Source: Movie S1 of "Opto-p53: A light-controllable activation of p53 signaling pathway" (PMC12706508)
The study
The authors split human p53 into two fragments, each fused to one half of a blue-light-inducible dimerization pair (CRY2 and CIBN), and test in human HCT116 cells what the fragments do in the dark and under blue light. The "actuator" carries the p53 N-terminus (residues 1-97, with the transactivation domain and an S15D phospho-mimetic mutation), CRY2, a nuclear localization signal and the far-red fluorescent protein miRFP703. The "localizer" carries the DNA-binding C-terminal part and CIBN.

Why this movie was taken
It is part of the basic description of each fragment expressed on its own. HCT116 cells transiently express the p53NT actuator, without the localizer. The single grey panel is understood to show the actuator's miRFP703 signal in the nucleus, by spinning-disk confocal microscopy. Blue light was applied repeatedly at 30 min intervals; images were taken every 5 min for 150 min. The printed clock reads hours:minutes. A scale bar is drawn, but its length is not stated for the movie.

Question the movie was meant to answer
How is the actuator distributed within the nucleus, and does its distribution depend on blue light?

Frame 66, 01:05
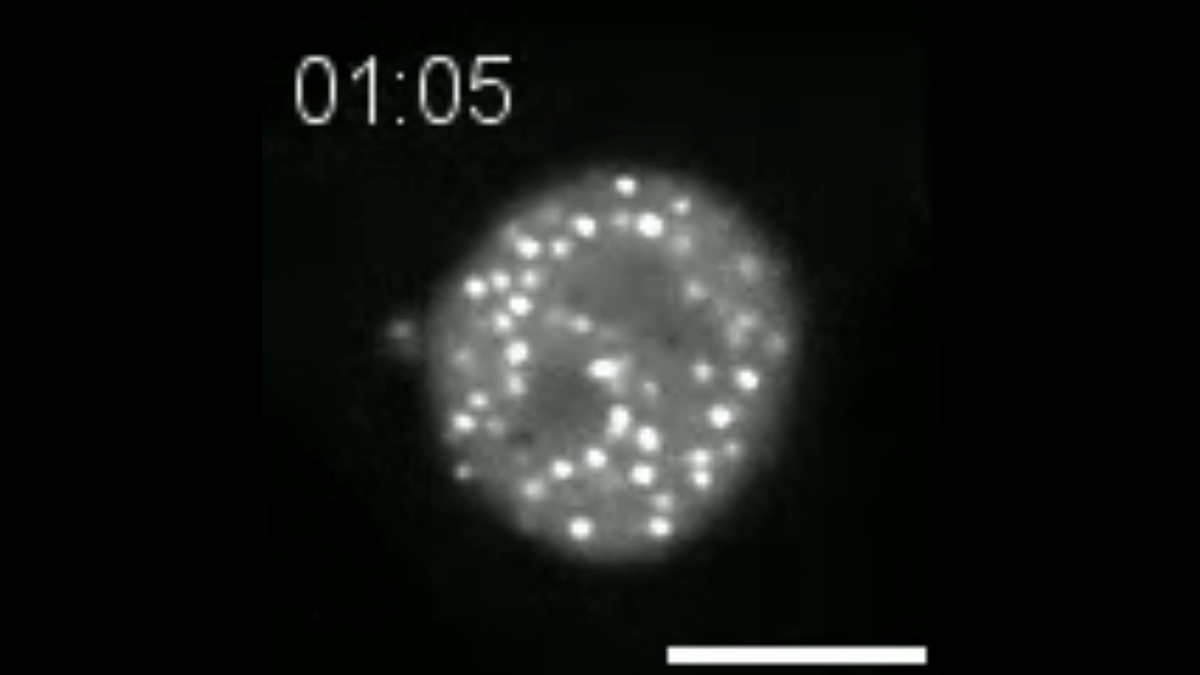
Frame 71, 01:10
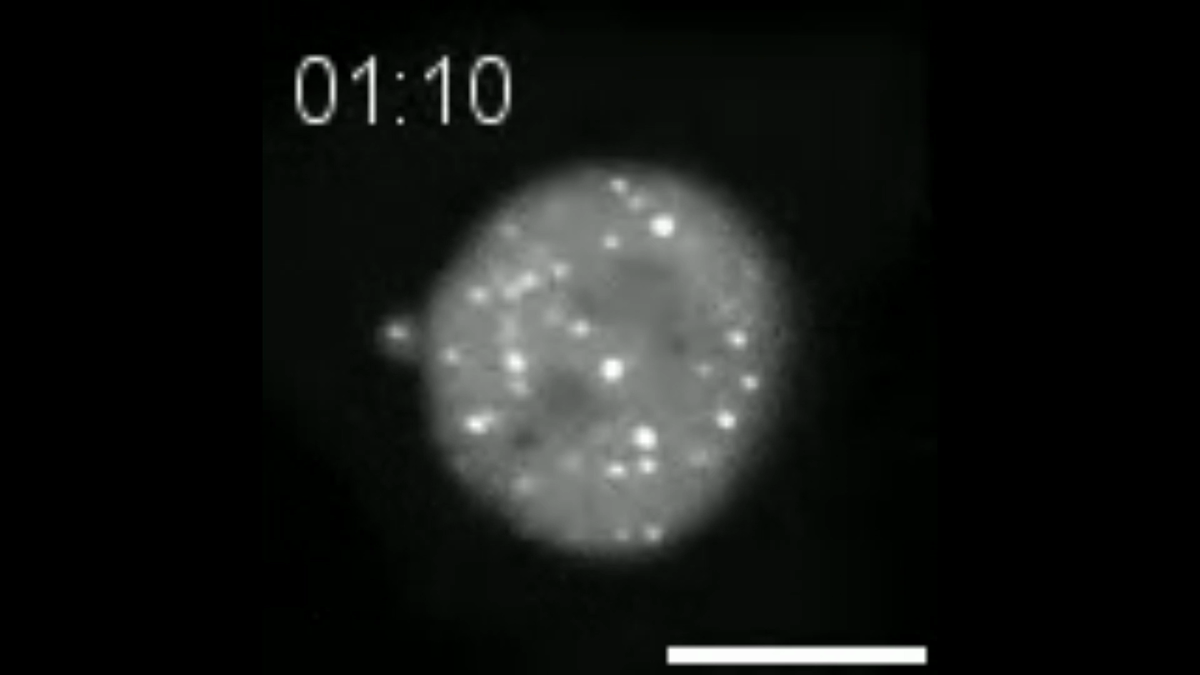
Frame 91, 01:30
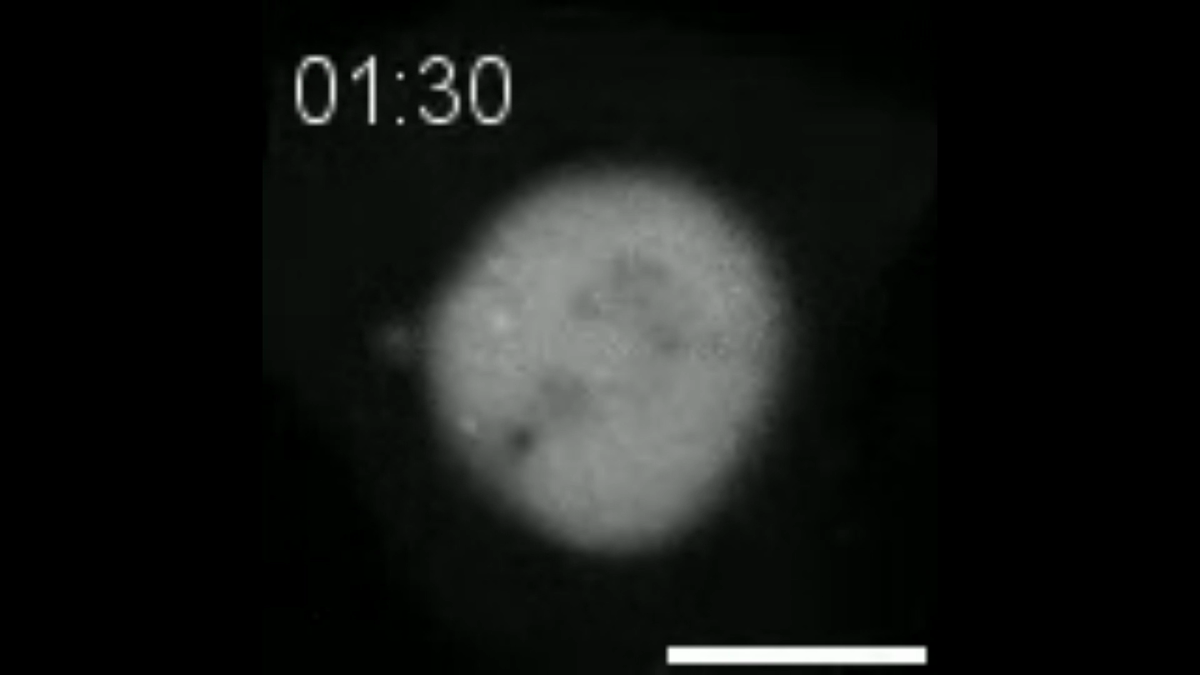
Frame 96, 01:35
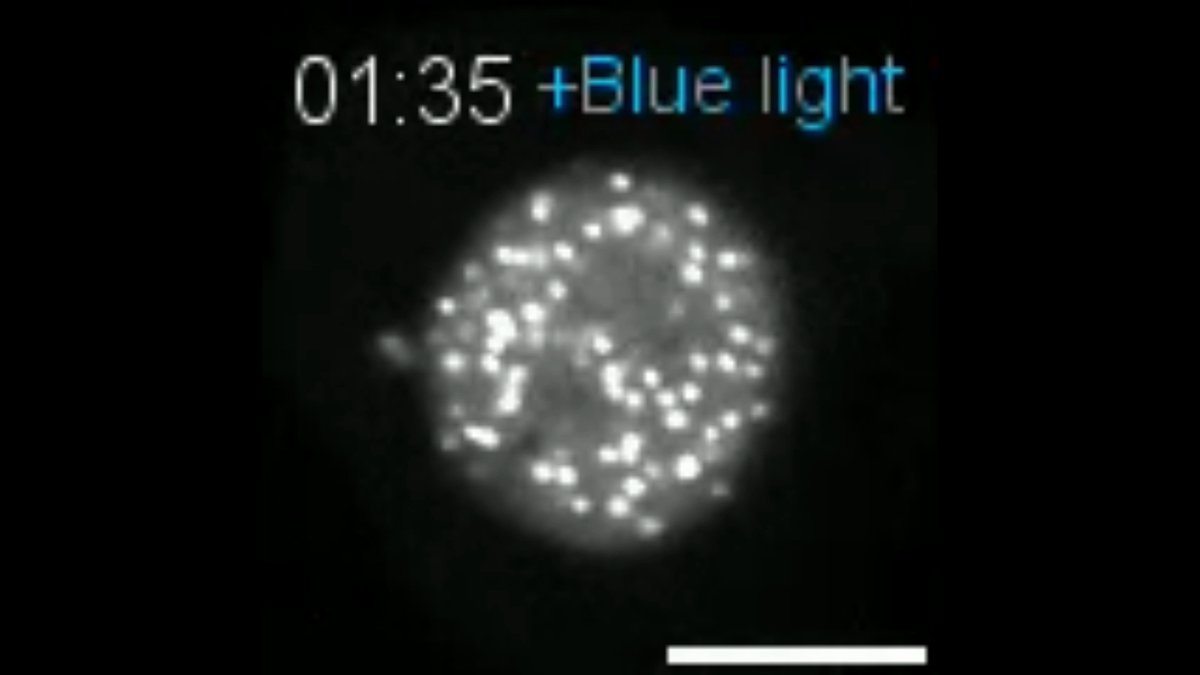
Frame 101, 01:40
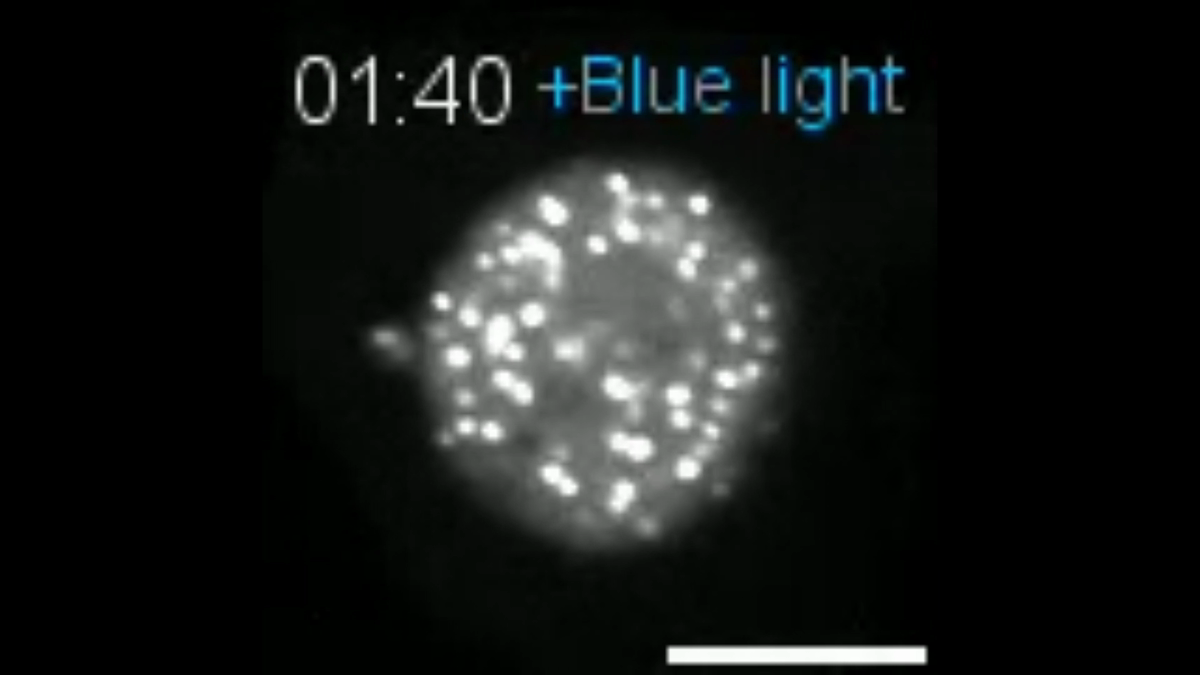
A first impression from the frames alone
Clusters dissolve more slowly and less completely after the second light period. Seen: after the first marked period foci fall to a handful by 01:20 and faint traces by 01:30. After an apparently identical second period several bright foci remain at 02:25 and about eight compact ones at 02:30. The much weaker unmarked foci at 00:05 were nearly gone one image later. Disassembly time therefore lengthens across the three episodes. Established: CRY2 reverts in the dark over minutes, which alone predicts the same rate each time. Inference: something beyond the photocycle is changing, such as rising actuator level, ageing of cluster contacts, or p53-part contacts with coactivators stabilising clusters. The exact light-off time inside each 5 min gap is unknown, and there are only two full cycles in one cell.

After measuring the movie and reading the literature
Protein clusters dissolve more slowly the second time
In the one human cell nucleus filmed, clusters of a light-controlled p53 fragment dissolved about 1.7 times more slowly after a second half hour of blue light than after the first, and a few were still there when the movie ended; why is untested, though a rising amount of the protein is the likeliest reason.

The tests that would decide the cause cannot be run here: there is one cell, two recoveries, and no series of expression levels. The population curve for the movie's own construct gives only weak support, and VP16 alone gives none.

What is seen. Blue light gathers the CRY2-tagged p53 fragment into dozens of nuclear foci, which dissolve in the dark. In this nucleus (1 of 1) they dissolved more slowly after the second lit period: time constant about 6 versus 10 min, with 0.3% versus 6% of the starting foci signal left after 30 min. All 16 settings agree. The starting signals are level. The lag grows from 0.8 to 9.2 min, so a different switch-off moment does not explain it. The display ceiling sat slightly lower in the second cycle, which could have inflated the result; clipping both cycles at one common level leaves it unchanged. Focus was a little worse in the second recovery, which should hide foci.

What the paper shows. Its text says only that foci are reversible and repeatable. Fig. 2A shows foci at 150 but not 90 min in what appears to be this cell. By eye, 8 of 10 foci-forming conditions show the same asymmetry, usually in one chosen cell each. Population curves are mixed: 5SD alone and both R273H combinations recover more slowly or less fully the second time; p53NT with localizer falls no slower early but ends higher. The movie cell is a strong example of a modest, inconsistent trend.

What is inferred. Residual foci with VP16 and with a coactivator-dead fragment plus localizer mean that p53-coactivator contacts are not required there; the dead fragment alone forms no foci and cannot test it. Rising actuator level is my leading cause, about 50%: diffuse signal is about 15% higher in the second recovery, larger foci usually last longer, and CRY2 clustering depends on concentration. Against it, 15% is small, the clustered fraction did not rise, 5SD slows despite a lower peak, and bright CRY2-alone cells leave no foci. Ageing or carry-over, and accumulated light, stay open.

Nearest opened work is the source paper, then studies of hardening granules over hours and of fusion-dependent dissociation. New is only an unremarked slowing in one cell. Plotting single-cell decays against expression level, and giving a first cycle late at matched level, would settle it.

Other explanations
1. Ageing or hardening of contacts, or carry-over between cycles: about 27%. For: slower late phase from equal starting signal. Against: foci were almost gone at 90 min (0.003 left); no material-property measurement; confounded with level and time. Untested.
2. Incomplete CRY2 reversion, accumulated light dose, stray light or experiment drift: about 15%. For: same direction in 8 of 10 still conditions. Against: VP16-alone population recovers alike both times. Untested.
3. p53-part contacts with coactivators as main cause: about 5%. Residual foci with VP16 and with coactivator-dead NC plus localizer show they are not required in those settings. The needed actuator-only test is unavailable because NC alone forms no foci.
4. Light-off timing, display ceiling or sampling plane: about 3%; tested and largely excluded.

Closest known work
Nearest opened: PMC12706508 (source), which plots both recoveries without remark. What is left as new is only the measured slowing, at equal starting signal, in one cell.
PMC5482817 (opened, passages): kinetics and efficiency of CRY2 cluster assembly correlate with intracellular concentration; clusters reversible; successive recoveries not compared in the passages read.
PMC6426440 OptoGranules (opened, passages): persistent or repeated light-driven assembly evolves to stable inclusions; intermittent granules fully disassemble between pulses; cytoplasmic G3BP1, hours; differs from nuclear activation-domain clusters over two cycles.
PMC7998649 OptoA1 (opened, passages): fused protein and mutations change how much of the clusters dissociates after light-off (67%, 49%, 33%); one light cycle in the paradigm read.
PMC13604679 (opened, passages): reversible optoDroplets, no cycle comparison in the passages read.
The 2017 optoDroplet paper is a lead from memory; search did not return it, untested.

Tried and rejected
Light-off offset: lag grows, rejected. Display ceiling: common clipping keeps the difference. Threshold and gain: 16 of 16 settings agree. One-sided or local effect: all four overlapping halves agree, left least. Focus: goes the wrong way to explain it. Splices: none. Larger clustered mass at second light-off: not seen. Three-episode trend including 00:05: dropped; a matching 5-min bump in Figs 2B, 2E, S3B suggests a set-up exposure (inference). A check returned no output and was rerun as; a check failed.

